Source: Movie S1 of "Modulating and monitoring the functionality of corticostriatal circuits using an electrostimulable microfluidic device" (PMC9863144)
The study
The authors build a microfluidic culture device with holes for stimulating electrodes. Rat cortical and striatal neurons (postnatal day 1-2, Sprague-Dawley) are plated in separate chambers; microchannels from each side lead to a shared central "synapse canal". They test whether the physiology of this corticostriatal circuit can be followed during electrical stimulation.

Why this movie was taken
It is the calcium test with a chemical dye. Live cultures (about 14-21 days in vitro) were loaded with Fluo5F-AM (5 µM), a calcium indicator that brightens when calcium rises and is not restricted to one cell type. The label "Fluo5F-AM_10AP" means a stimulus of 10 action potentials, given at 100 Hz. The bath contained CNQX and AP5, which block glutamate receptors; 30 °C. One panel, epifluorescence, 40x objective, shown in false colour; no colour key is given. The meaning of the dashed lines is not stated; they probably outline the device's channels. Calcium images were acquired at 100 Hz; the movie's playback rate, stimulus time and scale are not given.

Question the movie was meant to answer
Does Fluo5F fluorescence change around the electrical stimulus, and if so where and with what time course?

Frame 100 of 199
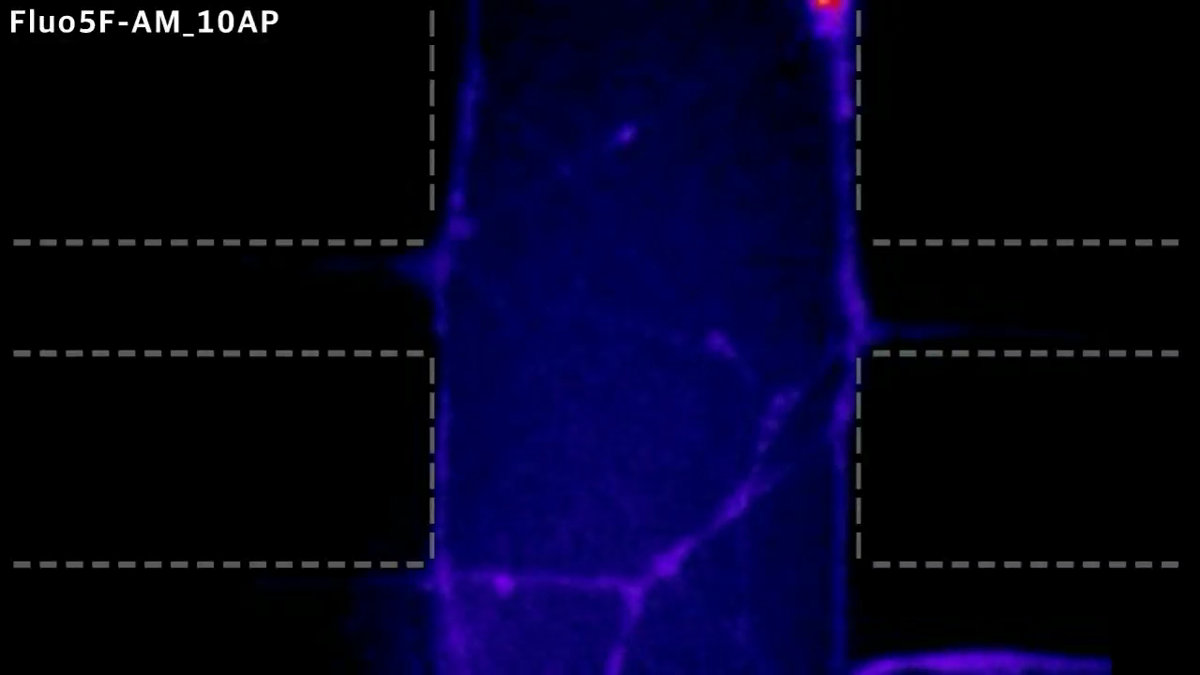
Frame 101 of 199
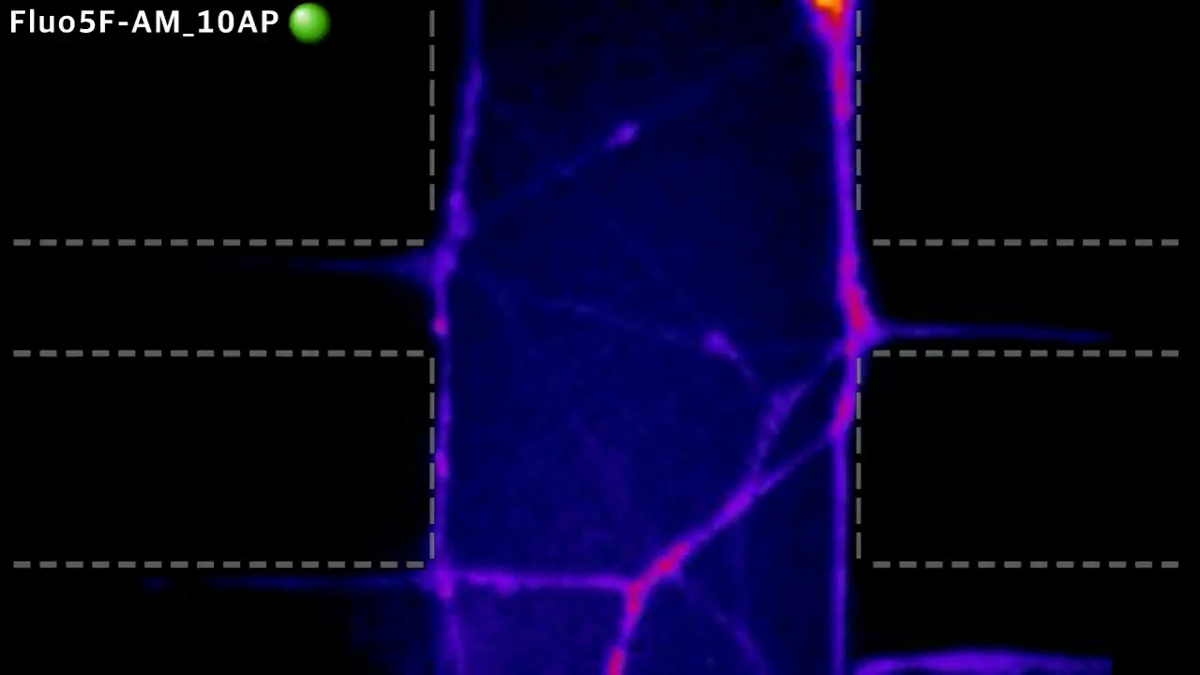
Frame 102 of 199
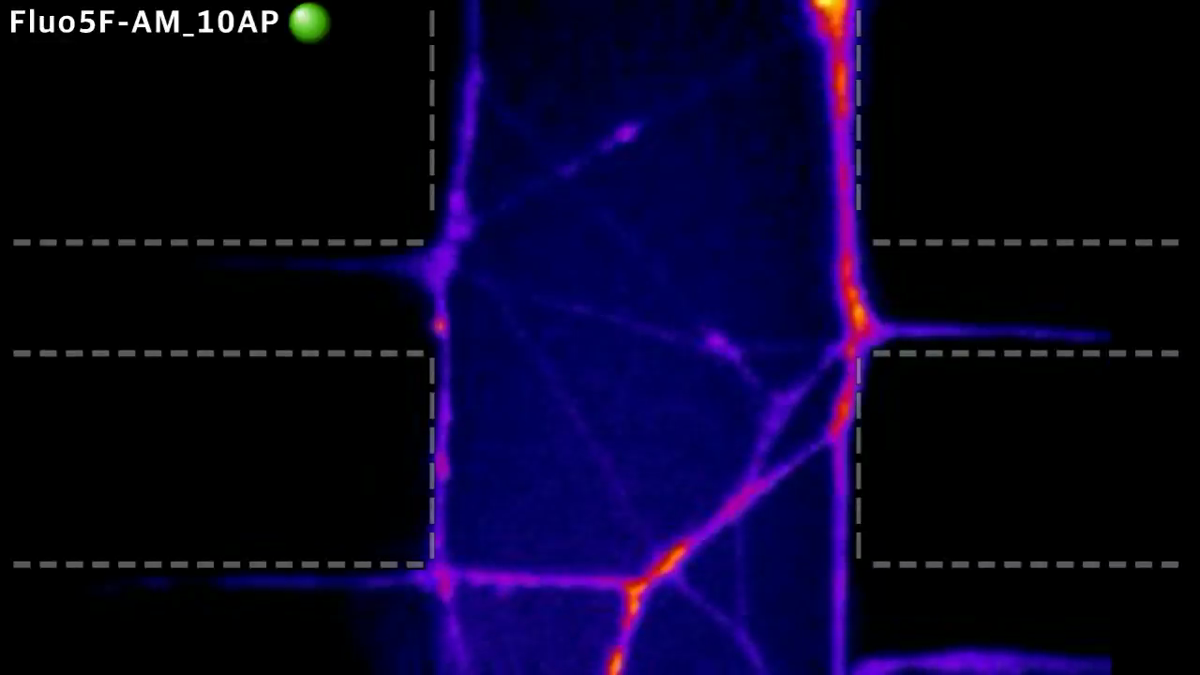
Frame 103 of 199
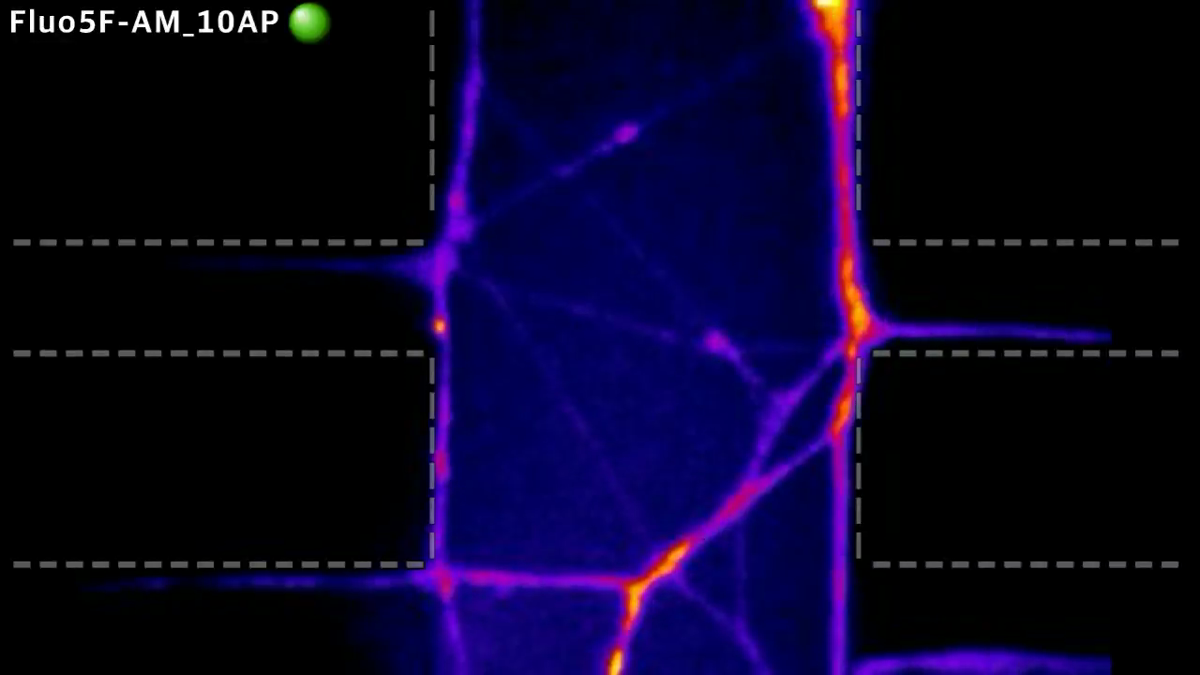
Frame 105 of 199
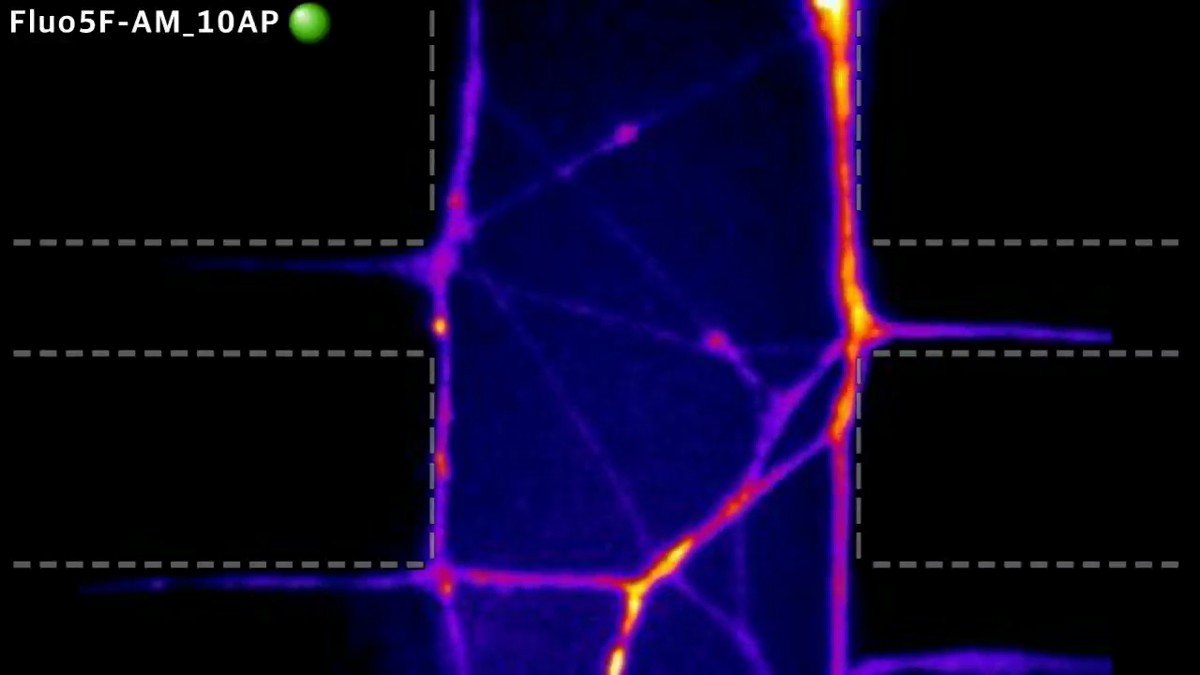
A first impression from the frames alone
A nearly invisible swelling becomes a calcium hot spot and stays marked after the train. Seen: this site can hardly be told from its shaft in frames 1-97. It becomes the strongest point on that wall by frames 103-108, and it remains a distinct spot through frame 199, when most of the wall process looks almost as it did at rest. The notes put its rise near tenfold, against about fourfold in the adjacent shaft, with about twice its resting signal left at the end. Other puncta further down the same wall respond far less. Inference: a low resting signal with a large rise fits a bouton dense in voltage-gated calcium channels better than a simple dye reservoir. Because it loses most of its rise at the usual pace and then keeps a tail, there may be two pools: cytosol that clears fast, and a slower store such as a mitochondrion. AM dyes are known to enter organelles, so the tail could be matrix dye reporting calcium taken up there. The movie ends before the tail resolves.

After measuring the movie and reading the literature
One axon swelling brightens most and fades slowly
One small swelling on the left wall of the canal gives an unusually large calcium signal after ten stimuli and is still brighter than at rest 0.9 seconds later; half to four fifths of that lingering glow is what its large peak alone predicts, and the cause of the rest is untested.

What cannot be tested comes first. There is one site, one trial, no synaptic or mitochondrial label, no blocker and no second Fluo5F movie, so the cause of this signal is open.

The observation holds. A swelling on the left wall, just below the upper channel mouth, is nearly invisible before the stimulus, becomes the brightest point on that wall and stays marked to the last frame. It rises 199 units from a rest of 17; the flanking shaft rises 38-49. Among 51 other maxima in the canal, 1 rises more; among 14 on the same wall, none does. At the end it is 2.45 times its rest, the shaft 1.4-1.5 times. Drift is at most 0.05 px, nothing clips, and simulated colour subsampling shifts the measurement by at most 5%.

The tenfold against fourfold contrast is softer than it sounds. The resting signal is close to the haze; subtracting 9 units turns 11.8 against 4.1 into 25 against 17. In absolute terms the spot gains 150 units over the adjacent shaft from 5 more at rest.

Is the lasting mark special? Partly. A site with so large a peak should keep 12.5-20.9 units if it behaved like others; it keeps 25.4. So half to four fifths is scaling. The rest is a real excess: its late time constant, 52 frames, is the slowest of 52 sites, and only 1 of 51 others keeps a larger fraction of its peak.

A second pool, such as a mitochondrion, is not shown. Against it: decay is also two-phase at other sites; a plateau of similar size is fitted at a lower swelling; published bouton transients are two-component without organelles (PMC3457933); and cortical boutons lacking mitochondria have the larger signals (PMC4948842). In Movie S2, 2 of 61 maxima rise 13- and 16-fold and keep 21-24% of peak with a vesicle-anchored sensor, although that sensor is slower. Large rise and slow tail are also not coupled: another swelling keeps more after only a 3.6-fold rise. Slower extrusion or buffering fits as well.

My reading (about 0.65) is a bouton-like swelling with strong calcium entry, more dye-filled volume, or both, and unusually slow clearance. That it is a bouton is inferred. All six figures were opened; Fig 3E plots 586 boutons with a sparse tail past 9, and Fig 3B shows slow tails, but the paper does not discuss this site. It is one new case of known bouton-to-bouton variation, so interest is low.

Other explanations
1. Larger dye-filled volume or crossing neurites, no special channels. For: swellings brighten more than shaft. Against: only +5 units at rest for +150 at peak; but Fluo5F is dim at low calcium (established) and haze removal cuts the ratio gap to about 1.5x. Does not explain the slow tail unless a larger surface-to-volume difference slows clearance. Contributor, about 0.4.
2. Slower local extrusion, geometry or buffering. For: slowest late decay of 52 sites, with no step or new spatial pattern. Against: nothing measured, but not separable from rival 3. About 0.45 for the unexplained remainder.
3. Organelle (mitochondrial) dye holding calcium, the first reader's second pool. For: a slow excess beyond scaling exists; AM dyes can enter organelles (established). Against: two-phase decay at other sites too; two-component decay described without organelles in PMC3457933; long tails in Movie S2 with a vesicle-anchored sensor, though GCaMP is slower; boutons WITHOUT mitochondria show the larger cytosolic signal in PMC4948842. About 0.15 for the remainder.
4. Focus shift or drift: at most 0.05 px and flanks do not follow. Below 0.03.
5. Display or decoding artefact. An underestimated peak would inflate the fraction, but simulated bias is at most 5% and the excess tail is about double the field median. Unknown display gamma and quantisation remain. About 0.1. The absolute end signal is read where decoding is clean.

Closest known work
Nearest opened: PMC3457933 (passages). Cultured hippocampal boutons on one axon differ substantially in calcium transient size, and decays have fast and slow components attributed to indicator and buffer non-equilibrium. Same: heterogeneity and two-phase decay. Differs: patch-loaded Fluo-4, identified axons, averaged trials, and similar decay rates between its example boutons. What is left as new: only that one site combines a top-ranked rise with the slowest late decay of 52, in one trial.
PMC4948842 (part): cortical axons; mitochondria-free boutons have larger cytosolic transients. Same: bouton-specific signals. Differs: 10 Hz trains, genetic sensors; points away from a mitochondrion at a large-signal site.
PMC3542534 (passages): boutons vary in release probability, pool size and channel repertoire on a near-identical rig; no tail in the passages read.
PMC7685170 and PMC4732196 (titles and abstract openings only): slow presynaptic calcium decay; mitochondrial uptake in terminals.

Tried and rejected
Pure scaling of the tail with the peak: fails, the spot is above all four predictions. Focus shift, drift and hard clipping: rejected. Colour-subsampling bias: at most 5% in simulation. Two-exponential fits as proof of two pools: better than one exponential plus offset at the spot (3.4 against 5.8) but also at the right hub (2.1 against 3.3), with poorly constrained components. A three-parameter late fit gives the spot a tau of 25 frames and a plateau of 0.099 of peak, while the swelling at y=583 has 0.107, so a plateau is not unique to the spot. Rule that a large rise goes with a slow tail: rejected, since (627,131) keeps the largest fraction with a 3.6-fold rise and the right hub rises 8.6-fold with a small tail. Luma decoding: same order of tail fractions (0.179; flanks 0.130 and 0.087) but not monotone, so used only as a rough check. Corrected from my first version: late time constants on the wall are 27-46, not 30-45, and most of the tail is not always explained by scaling.

